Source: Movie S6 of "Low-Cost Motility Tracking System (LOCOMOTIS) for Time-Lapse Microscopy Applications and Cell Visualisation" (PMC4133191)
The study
The authors build a time-lapse system from three identical inexpensive USB microscopes, inverted under a heated stage and run from one computer, and try it on several cell types and assays.

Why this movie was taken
It is one of three scratch assays filmed in parallel, one well per microscope; this is camera 2. Human MDA-MB-231 breast cancer cells were grown to near full confluence in a 6-well plate and scratched with a sterile scalpel tip. No drug treatment is described. Transmitted white LED light from above, no fluorescent marker; thermostat at 37°C, no CO2 supply. Single panel, converted to 8-bit grey and stabilized in ImageJ. The caption says 10 h and the methods say one image every 4 min, but the file has 240 frames, which does not fit both, so the frame interval is unsure. No clock or scale bar; at maximum magnification the 640-pixel width is 0.99 mm (setting not stated for this movie).

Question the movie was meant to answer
Can this microscope follow the cells and the scratch over a long recording, and what do they do over that time?

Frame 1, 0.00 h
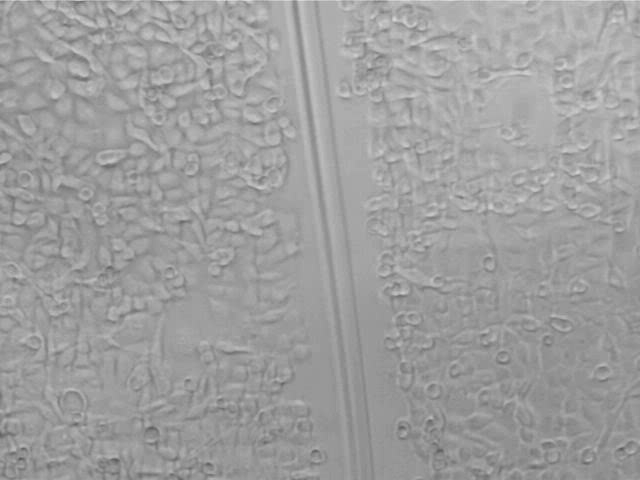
MDA-MB-231 cells, a human breast cancer line, form a nearly confluent sheet on plastic here, and the scalpel has cut a cell-free strip through it. These cells are known to be mesenchymal-like: they have little E-cadherin, adhere loosely, and crawl by pushing out actin-rich lamellipodia, gripping the substrate through integrins and pulling up the rear. A scratch removes neighbours and so frees the edge cells from contact on one side. In other work, such cells enter the gap partly as individuals rather than as a tight epithelial front. The assay asks whether they do so here, and whether they stay healthy without supplied CO2, since bicarbonate-buffered medium would tend to turn alkaline.

The wound looks fresh. Both margins are ragged but still face an empty strip, roughly 100–150 µm wide if magnification is maximal, and no cell clearly extends into it. The long parallel lines inside are probably a groove cut into the plastic, which might guide or hinder crossing cells. Behind the margins, most cells are flat, polygonal or spindle-shaped and attached, with some small bare patches. Round, sharply outlined cells are scattered through the sheet and clustered along the cut; they could be dividing, loosened or dying, and only later behaviour can separate these.

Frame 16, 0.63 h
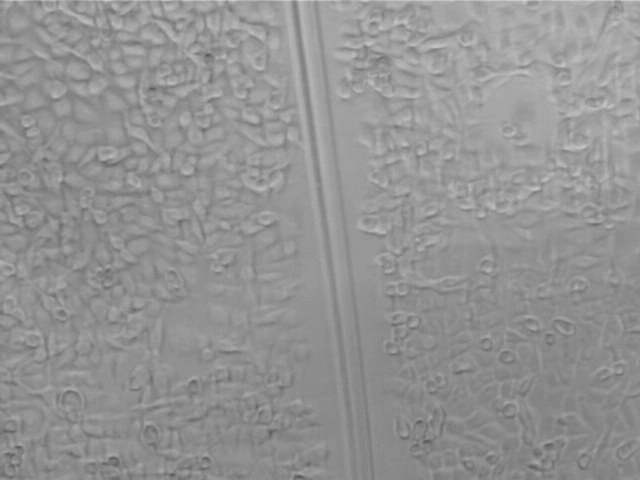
The edge cells have begun to polarise toward the free space, but the sheet as a whole has barely advanced. On both margins, single cells push short, blunt extensions into the strip: one beside the groove on the upper left, and several on the right, where a cell midway down the margin now projects ahead of its neighbours. They reach perhaps 10–20 µm at maximal magnification, and no cell has clearly crossed the groove. Loss of contact on one side probably lets Rac-driven actin assembly concentrate at the free edge. This patchy start fits loosely coupled cells better than a cohesive front.

Behind the margins, cells shift and change shape, so the layer is alive and motile. On the right, a round cell near the margin has given way to a spindle shape, suggesting respreading, whereas several others stay round, including one in the bare patch. That patch remains open. Too little time has passed to judge the effect of missing CO2.

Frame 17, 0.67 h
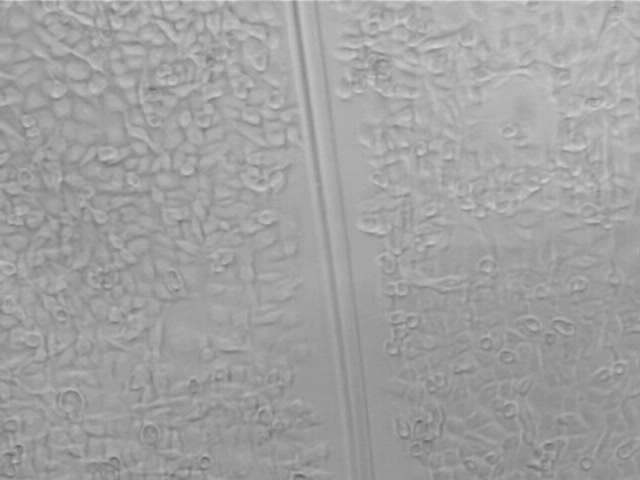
The wound margins hold their positions over this single frame step, with no clear advance on either side. The cell reaching the groove on the upper left and the projecting cell midway down the right margin both keep essentially the same outline and reach, and the groove remains uncrossed. This is expected rather than a sign of stalling: MDA-MB-231 cells typically crawl at a fraction of a micrometre to about one micrometre per minute, so in the 2.5–4 minutes between images they would move only a few micrometres, close to what this optics can resolve. Lamellipodia may be extending and retracting within that limit, unseen.

The round cells along the cut and the one in the bare patch also stay in place, so they are probably still tethered to the plastic or to neighbours rather than floating free. This interval cannot show whether they are dividing, injured or about to respread.

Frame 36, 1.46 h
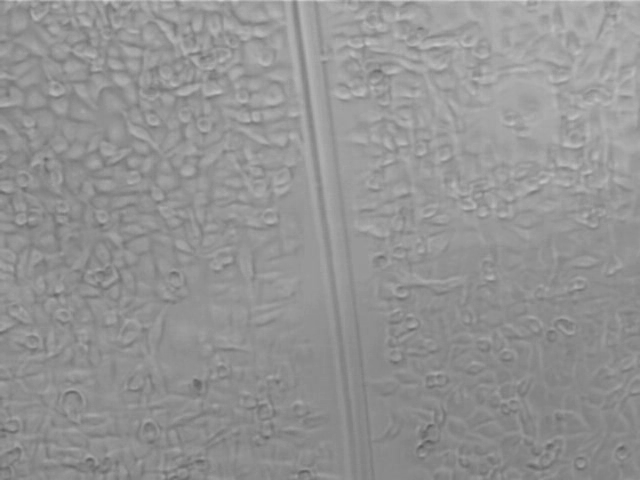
The edge cells are now entering the strip individually, while cells behind them appear to divide. On the right margin, several cells in the upper half send tapered protrusions into the gap, one as a thin sheet that nearly touches the groove, so the free margin there falls from about 30 to under 15 µm if magnification is maximal. Near the bottom, a cell that was rounded at the margin gives way to a thin, crescent-shaped one lying nearer the groove, probably a spreading lamellipodium. On the left, the uppermost cells reach the groove's near side. No cell body has clearly crossed it. The projecting cell midway down the right margin has flattened rather than advanced, so protrusion does not always become net movement.

Some round cells now look mitotic: one in the left sheet near the margin rounds up and then becomes a side-by-side pair that persists, and one in the right sheet becomes a stacked pair within a frame or two, by about 0.8 h. Such divisions suggest the cells still tolerate these conditions. Other round cells persist, and one low in the left sheet has turned dark, which could mean death or a shift in focus. The bare patch on the right stays open.

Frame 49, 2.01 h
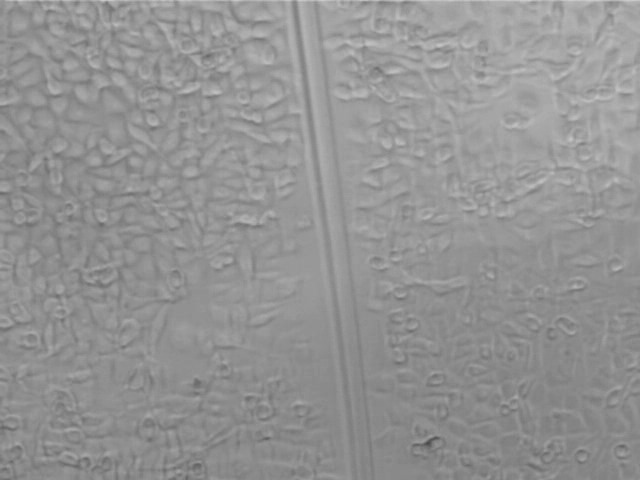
The upper half of the wound is closing up to the groove, through single cells that spread and probe rather than through a moving sheet. In the upper half of the right margin, several cells now have wedge-shaped fronts facing the gap, probably lamellipodia anchored by new adhesions, and many of their tips lie within about 10–15 µm of the groove at maximal magnification. On the left, a small body now lies close to the groove about halfway down. Lower on the left, the strip stays clear. Midway down the right, a round margin cell elongates into the strip, then appears more compact, either a respreading attempt or part of a division. The thin crescent cell near the groove has faded, probably by flattening. The upper left cells still meet the groove, and no body has clearly crossed it, so it may be acting as a barrier.

Rounding and respreading continue in the sheet. A tight pair of rounded cells in the upper right sheet suggests another division, and a round cell near the left margin gives way to an elongated row. A large rounded cell low on the left becomes irregular, through respreading, division or blebbing. The dark cell nearby stays dark and in place, making death likelier than a focus shift. The bare patch on the right stays open.

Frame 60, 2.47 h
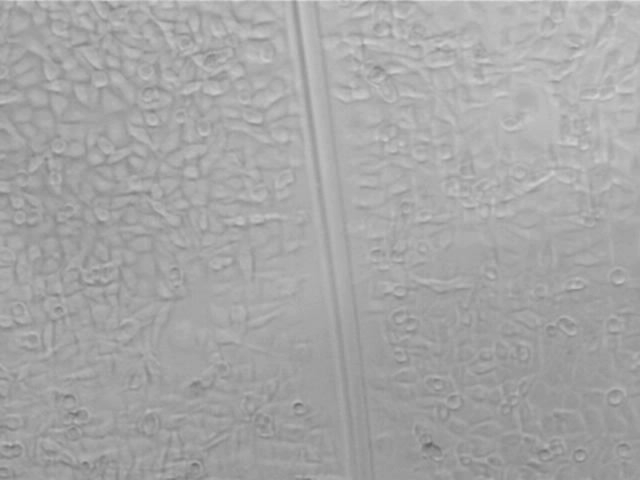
The sheet is still remodelling cell by cell, without a coordinated advance. On the left margin about halfway down, a lumpy group of cells gradually draws out into a thin row pointing at the groove, probably pulled forward by adhesions at its tip. On the right, flat fronts in the upper half hold the ground gained near the groove and a few extend further, while the lower left strip stays clear. No body has clearly crossed the groove.

The large rounded cell low in the left sheet has broken up into a cluster of small, sharply outlined round bodies. Its irregular, blebbed stage on the way suggests apoptosis, but a division beside other rounded cells would look similar. Near the lower left margin, a cell contracts into a compact sphere and stays that way. In the right sheet, several more cells round up; one far from the wound turns from a spindle into a smooth ball by about 2.2 h. These could be entering mitosis, when cells shed most of their adhesions, or losing grip under stress; only respreading as pairs would favour mitosis.

The dark cell has become slightly broader and less sharply outlined, so my earlier leaning toward death is less secure. Both bare patches remain open.

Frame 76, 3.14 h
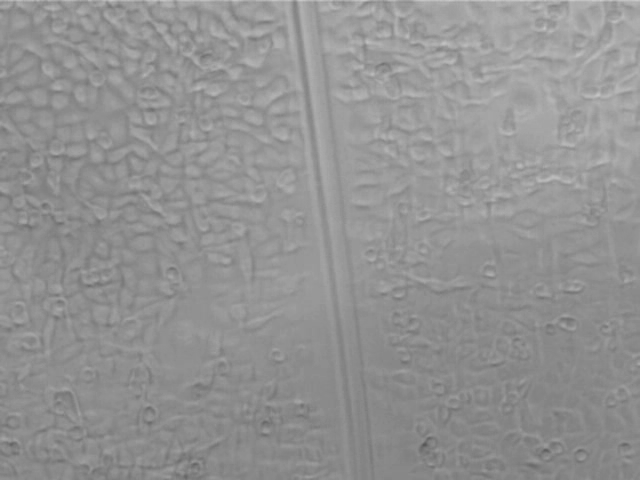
Two rounded cells in the right sheet divide in this interval, which supports mitosis for at least some of the rounded cells. Low and far from the wound, a smooth ball elongates at about 2.8 h and separates into two adjoining bodies by about 2.9 h. A second, nearer the wound, becomes oval at 3.05 h and two bodies by 3.1 h. That sequence, a ball, a brief elongation, then two cells that persist, is what anaphase and cytokinesis produce. The upper margins meanwhile lie close to the groove, while the lower left strip stays clear.

The cell in the right bare patch turns from a curled shape into a teardrop by about 2.9 h and keeps it; it is probably anchored at one end and repolarising, but it hardly travels. Below that patch, a long branched process shortens as small rounded bodies appear beside it, which could be actomyosin-driven retraction with blebbing, or neighbours rounding up. A lumpy cell beside the patch becomes coarsely textured, perhaps from stress.

On the left margin, the row pointing at the groove is lost early, so that reach was transient. The cluster low on the left gives way to a larger, angular outline, which weakens my apoptosis reading. The groove remains uncrossed.

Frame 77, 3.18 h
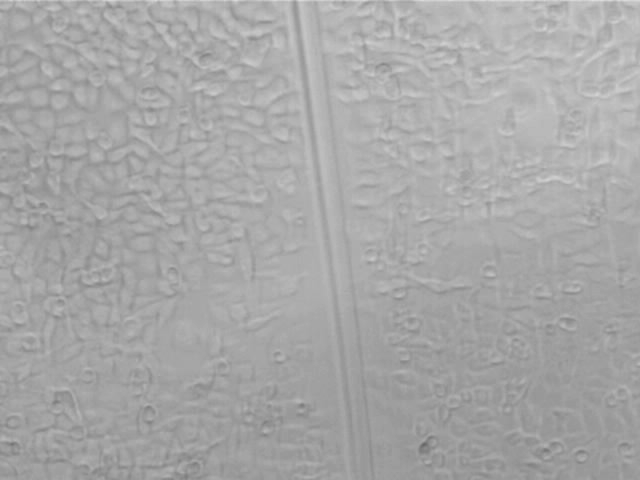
The sheet is essentially unchanged over this single frame step, as expected for cells that crawl only a few micrometres in that time. The spindle cell lying obliquely near the left margin keeps its length and its angle toward the groove, so it is probably held in tension between adhesions at its two ends, and the solitary round cell below it stays put. Neither margin advances, and no cell body crosses the groove.

The one possible change is on the right margin, in the lower half, where two small adjoining bodies now look more like a single broader ring with a fainter neighbour. One cell may be flattening or sliding against the other, but a small focus shift with the slight brightening of the field could give the same look, so this needs later frames. The adjoining bodies low in the right sheet persist, which is compatible with a recent division, and the teardrop cell stays anchored in its bare patch.

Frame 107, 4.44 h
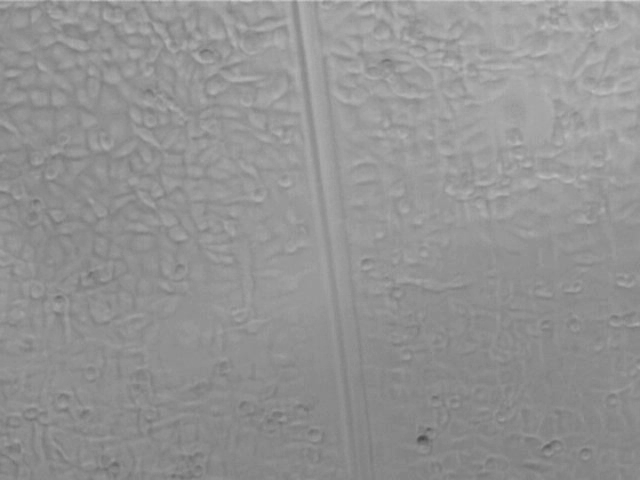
The margin cells have now covered most of the free plastic beside the groove in the upper half, and the sheet turns over cell by cell, with some cells dividing and others possibly dying. On the right, flat outlines reach the groove's edge along the upper half by about 3.8–4.4 h and, more faintly, lower down, while on the lower left a clear strip about 30–40 µm wide remains at maximal magnification. Cells fan toward the groove without clearly crossing it.

In the upper left sheet, a cell that had stayed round until about 3.8 h gains a chain of small bodies by 4.0 h and ends as a granular string. Caspase-driven blebbing and fragmentation would look like this, although debris from a neighbour is possible. Low on the right margin, an irregular dark cell becomes compact and much darker by about 3.8 h and stays so, probably through shrinkage and condensation; no viability marker confirms it.

The oblique spindle near the left margin keeps its place and direction throughout, still probably held between adhesions. The round cell beside it becomes two small bodies at about 4.1 h, probably a division, and the solitary round cell below flattens by about 3.7 h. The angular cell low on the left disappears, and the teardrop cell becomes blockier. Missing CO2 could contribute to losses, but scalpel injury could too.

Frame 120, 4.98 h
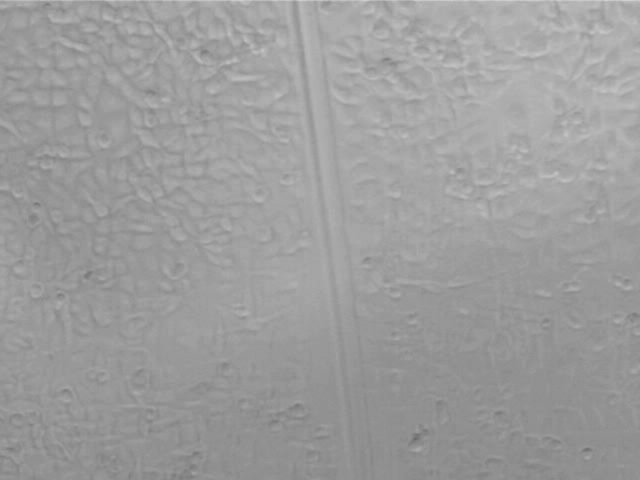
The sheet still shows blebbing-like shape changes beside respreading, while the upper margins stay close to both sides of the groove. On the upper left margin, small beaded bodies appear among elongated cells near the groove by about 4.9 h. In the right bare patch, the blocky cell breaks into a cluster of small round bodies by the last frame, and a long neighbour looks similarly granular. Actomyosin-driven blebbing fits both, whether from apoptosis or a stressed, retracting cell.

The very dark cell low on the right margin stretches out from about 4.6 h and ends paler and lumpy. My reading of stable shrinkage and condensation was therefore too firm: it may be fragmenting, moving or partly respreading.

Midway down the same margin, a round cell turns oval by about 4.7 h, then irregular, probably rebuilding adhesions. The adjoining pair low in the right sheet becomes flatter and fainter, compatible with daughters respreading, though softening contrast could contribute. On the lower left, the strip beside the groove is still clear, and no body clearly crosses the groove.

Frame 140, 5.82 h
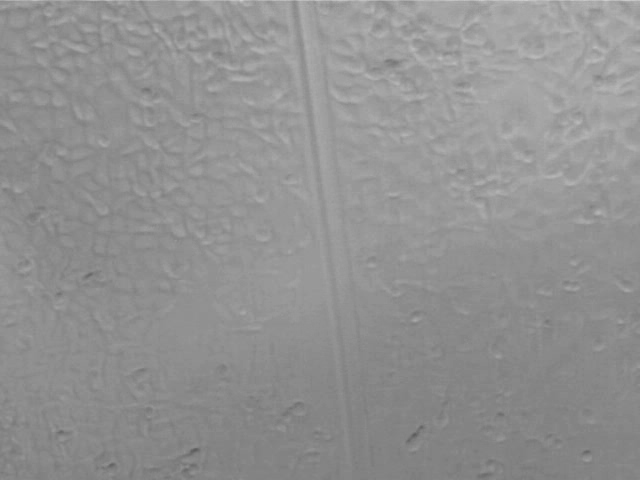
The cell in the right bare patch probably divided rather than died. Its cluster of small bodies draws out into an oblique granular streak by about 5.3 h, then resolves into two bodies that move apart by 5.7 h and stay separate. Cortical blebbing commonly accompanies cytokinesis, so this weakens my earlier apoptosis reading, although two overlapping neighbours parting would look similar. At the patch's lower edge, a neighbouring cell develops a long curved border, probably a spreading margin.

Other cells also argue against widespread fragmentation. The dark cell low on the right margin becomes a compact rod by about 5.3 h and stays so; it may be a contracted cell still held at its ends, or a dying one. The beaded bodies on the upper left margin give way to smooth elongated cells. Midway down the right margin, an irregular cell rounds up by about 5.4 h, perhaps entering mitosis or losing adhesion. Flat cells border both sides of the groove in the upper half, the lower left strip still looks clear, and no cell body clearly crosses the groove.

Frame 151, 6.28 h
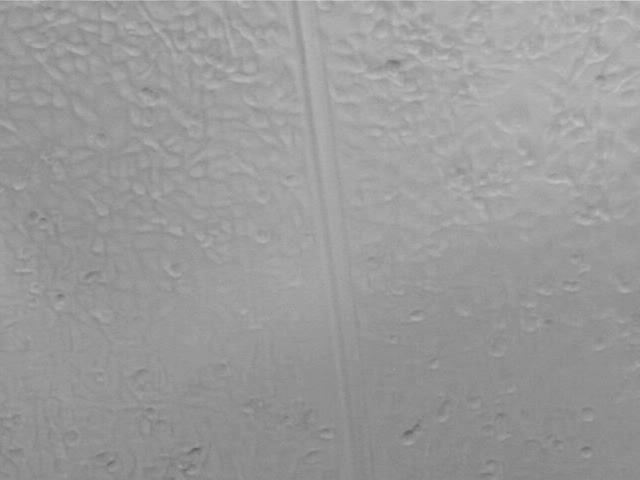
The two bodies in the right bare patch are behaving like daughters re-entering interphase, which supports my division reading. The upper one flattens into a broad, thin cell with a curved rim, probably a lamellipodium rebuilding adhesions, while the lower one stays compact and remains apart. The neighbour whose long curved border I took for a spreading margin loses it by about 6.0 h, and a straight, thin process lies there for the rest of the interval. That margin was therefore not stable; the cell probably retracted or redrew itself along one axis.

Midway down the right margin, the round cell becomes oval by 5.9 h and stays single, so brief loss of adhesion now fits better than mitosis. Low on the left margin, a rounded cell gives way to scattered small bodies by about 6.0 h, compatible with blebbing death or a disordered respreading. The dark rod low on the right narrows into a compact body with a thin tail, probably by further contraction. The groove remains uncrossed.

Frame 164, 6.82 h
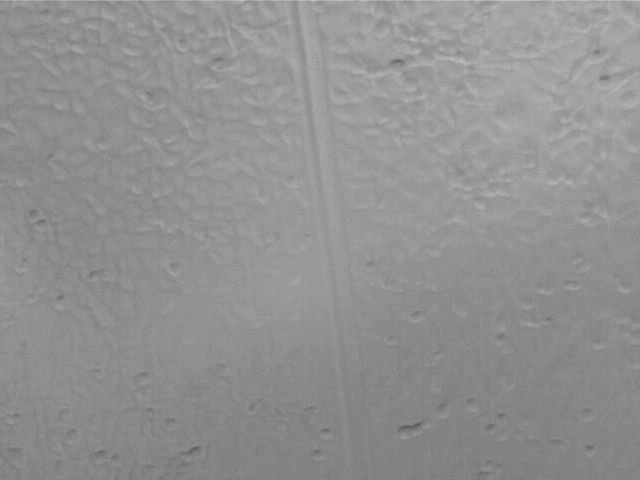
The sheet continues to swap compact cells for spread ones, and the right bare patch now fills by spreading rather than by arrival of migrating cells. The lower of its two bodies stays compact until about 6.4 h, then flattens, leaving faint, broad outlines. Both probable daughters have therefore now spread, probably as integrin adhesions reform. Near the patch, the straight process shortens into a kinked, lumpy one, which suggests retraction.

In the upper right sheet, a dark-bodied cell shows a long thin process pointing toward the groove by about 6.65 h and keeps it, perhaps anchored at its tip, but its body does not follow. In the upper left sheet, a cell rounds up, through either mitosis or loss of grip.

The dark rod low on the right margin becomes a thicker, two-lobed body. That weakens my reading of progressive contraction; partial respreading, overlap with a neighbour or late blebbing remain possible. The groove remains uncrossed.

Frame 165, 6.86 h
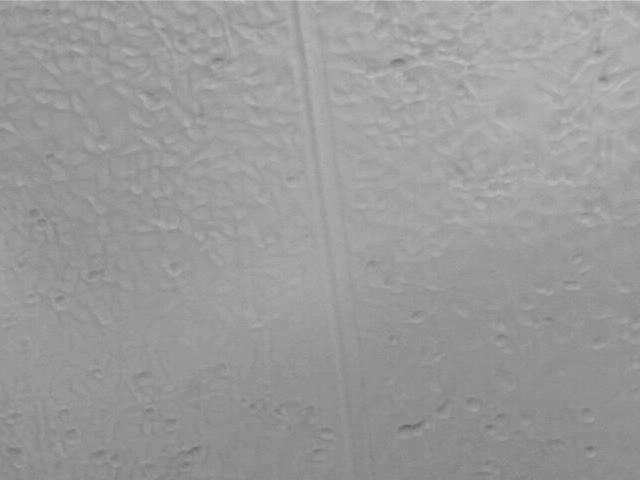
The sheet is essentially unchanged over this single frame step, which again fits cells that move only a few micrometres between images. Neither margin advances, the groove stays uncrossed, and the dark-bodied cell in the upper right sheet keeps its long process toward the groove without its body following, so the process is probably still held by adhesions at its tip.

The two-lobed dark cell low on the right margin looks slimmer, and several round cells along both margins look flatter. Because relief softens in many unrelated cells at once, a slight focus or lighting shift explains this better than simultaneous respreading. It also means that the thickening I reported in the dark cell at 6.82 h may have been partly optical, so its state, whether contracted, respreading or dying, stays open.

Low on the left margin, the small scattered bodies persist near their earlier places, so they are probably still attached remnants or a blebbing cell rather than floating debris.

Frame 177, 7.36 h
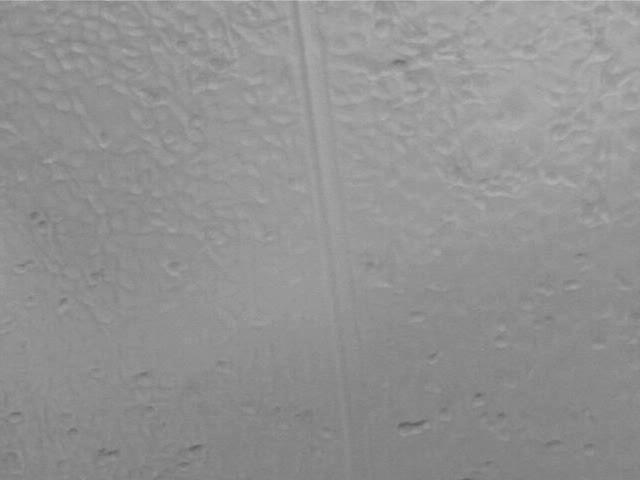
The cells still change shape locally without crossing the groove, and a protrusion that reaches toward it does not commit its cell to travel. In the upper right sheet, the dark-bodied cell stays in place with its long process still pointing at the groove. The half nearest the body stays distinct, while the far half becomes fainter by 7.36 h; its tip may be thinning or flattening, but general loss of relief could contribute, so release of its adhesions is not shown.

Along the right bare patch's far side, elongated cells give way by about 7.1 h to shorter, rounded outlines bulging toward the open area, probably as they release old adhesions and repolarise. The broad, thin outlines lower in the patch persist, which fits stable spreading of the probable daughters.

On the left margin about halfway down, a compact cell becomes distinct by about 7.1 h, through mitotic rounding or loss of grip. The dark two-lobed cell low on the right persists, so focus alone does not explain its shape, though its viability remains unclear. The groove remains uncrossed.

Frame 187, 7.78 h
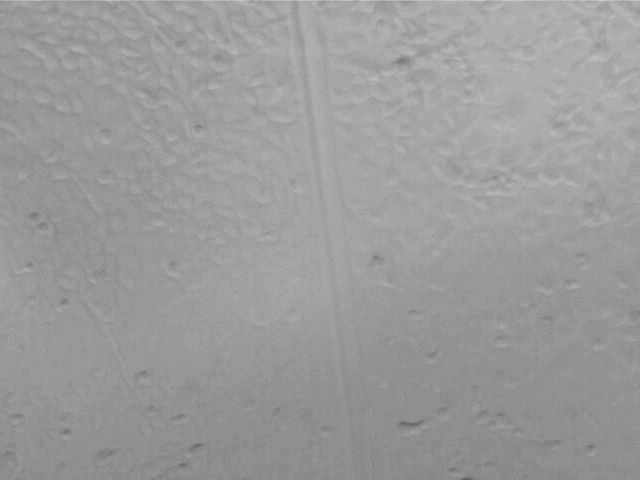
The cells still remodel individually, and a few extend or contract strongly. Low in the left sheet, a short elongated cell seems to draw out a very long, thin process, traceable from about 7.45 h and clear by 7.78 h. It runs obliquely toward the lower end of the strip. It is probably a spindle cell stretching between distant adhesions, or a retraction fibre left by a moving body. In the upper left sheet, two cells become compact and round by the last frame, entering mitosis or losing grip.

Midway down the right margin, an indistinct cell contracts into a small dark body by about 7.6 h and stays so, through rounding or death. The patch's lower border remains a row of small bodies, so it has not spread into the space.

In the upper half, cells still lie close to both sides of the groove; in the lower half, relief is now too soft to show how far flat cells have filled the gap. No body has clearly crossed, which keeps a physical barrier plausible.

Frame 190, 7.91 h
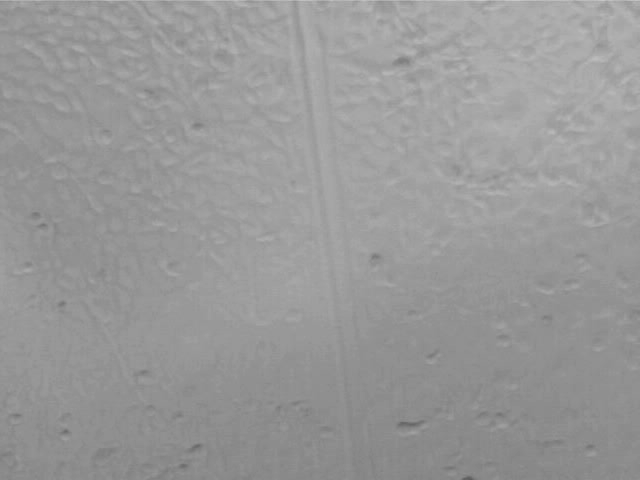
The sheet changes little over these few frames, as expected for slow crawling, and the margin cells hold their positions beside the groove. The long thin process low in the left sheet keeps its course but becomes fainter, with no visible advance at either end. It joins a cell body at its upper end and was not there earlier, when relief was sharper, so it is a cell process rather than a mark in the plastic, probably held taut by a distant adhesion or left as a retraction fibre.

Low on the left margin, small bodies form a clearer beaded arc by 7.82 h and keep it, compatible with blebbing around a cell's edge or attached remnants of a dying one. The small dark body midway down the right margin stays compact, with no sign yet of respreading or splitting into daughters. Several low-right cells look flatter, but generally softer relief makes simultaneous spreading doubtful. The groove remains without a clear crossing.

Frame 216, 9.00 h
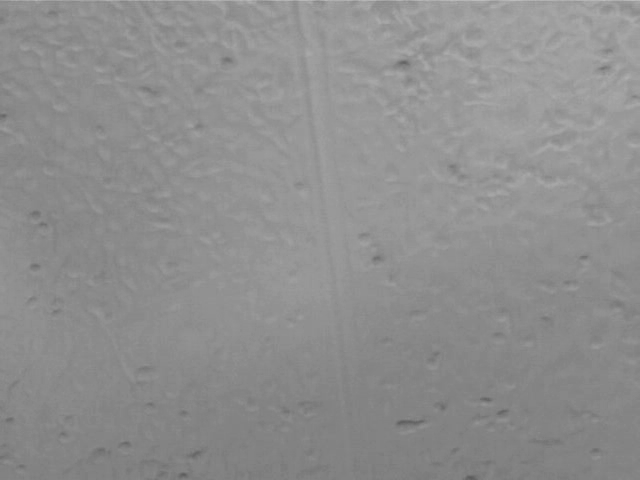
The cells continue to round up and spread one by one, and the right bare patch now gains some cover from its far side. There, short rounded outlines give way by about 8.45 h to a wavy edge reaching into the patch, which persists. It is probably a set of lamellipodia gaining adhesion, so closure here is more than spreading of the probable daughters.

Midway down the right margin, a second compact cell moves down along the margin from farther up and stops just above the small dark one by about 8.6 h. It covers roughly 40 µm at maximal magnification in under an hour, fast for this sheet, so it is crawling quickly or sliding while loosely held. The pair is therefore two neighbours meeting, not daughters of a division. Other cells become dark and compact in both upper sheets, through mitosis or loss of grip. A cluster low on the right becomes separate dark, elongated bodies, perhaps by contraction.

The two-lobed dark cell scarcely changes all hour, compatible with death or firm anchorage. The long process low on the left keeps its course while the cell body at its upper end becomes more compact, which fits a taut, anchored process or retraction fibre rather than continued extension. No cell clearly crosses the groove.

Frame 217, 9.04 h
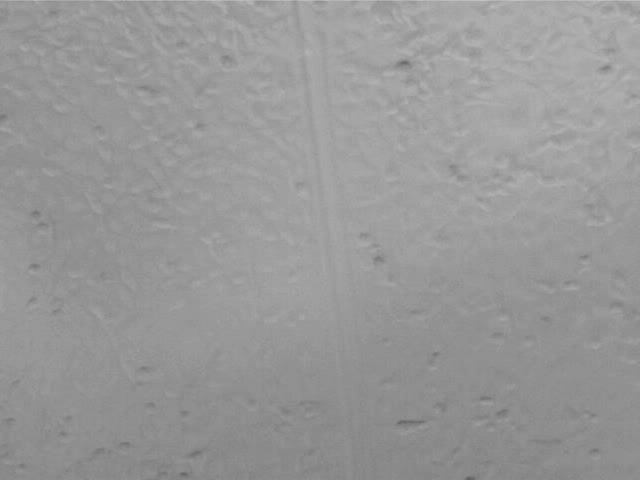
The sheet is essentially unchanged over this single frame step, as expected for cells that crawl only a few micrometres between images. Neither margin advances, and no cell body clearly crosses the groove. Midway down the right margin, the two compact bodies keep their places and spacing, so the one that moved in along the margin has settled and both are probably attached to the plastic. A faint mark between them now looks slightly clearer. It could be a bleb, a thin contact between the two neighbours or another cell's edge, but one frame cannot tell these apart.

Many unrelated cells lose relief together, including the wavy edge in the right bare patch and the rounded cell low on the left, so a focus or lighting shift explains this better than simultaneous spreading. The two-lobed dark cell low on the right looks slimmer again under the softer contrast, as at 6.86 h, so its lobes are weak evidence about its state; its fixed position still fits death or firm anchorage.

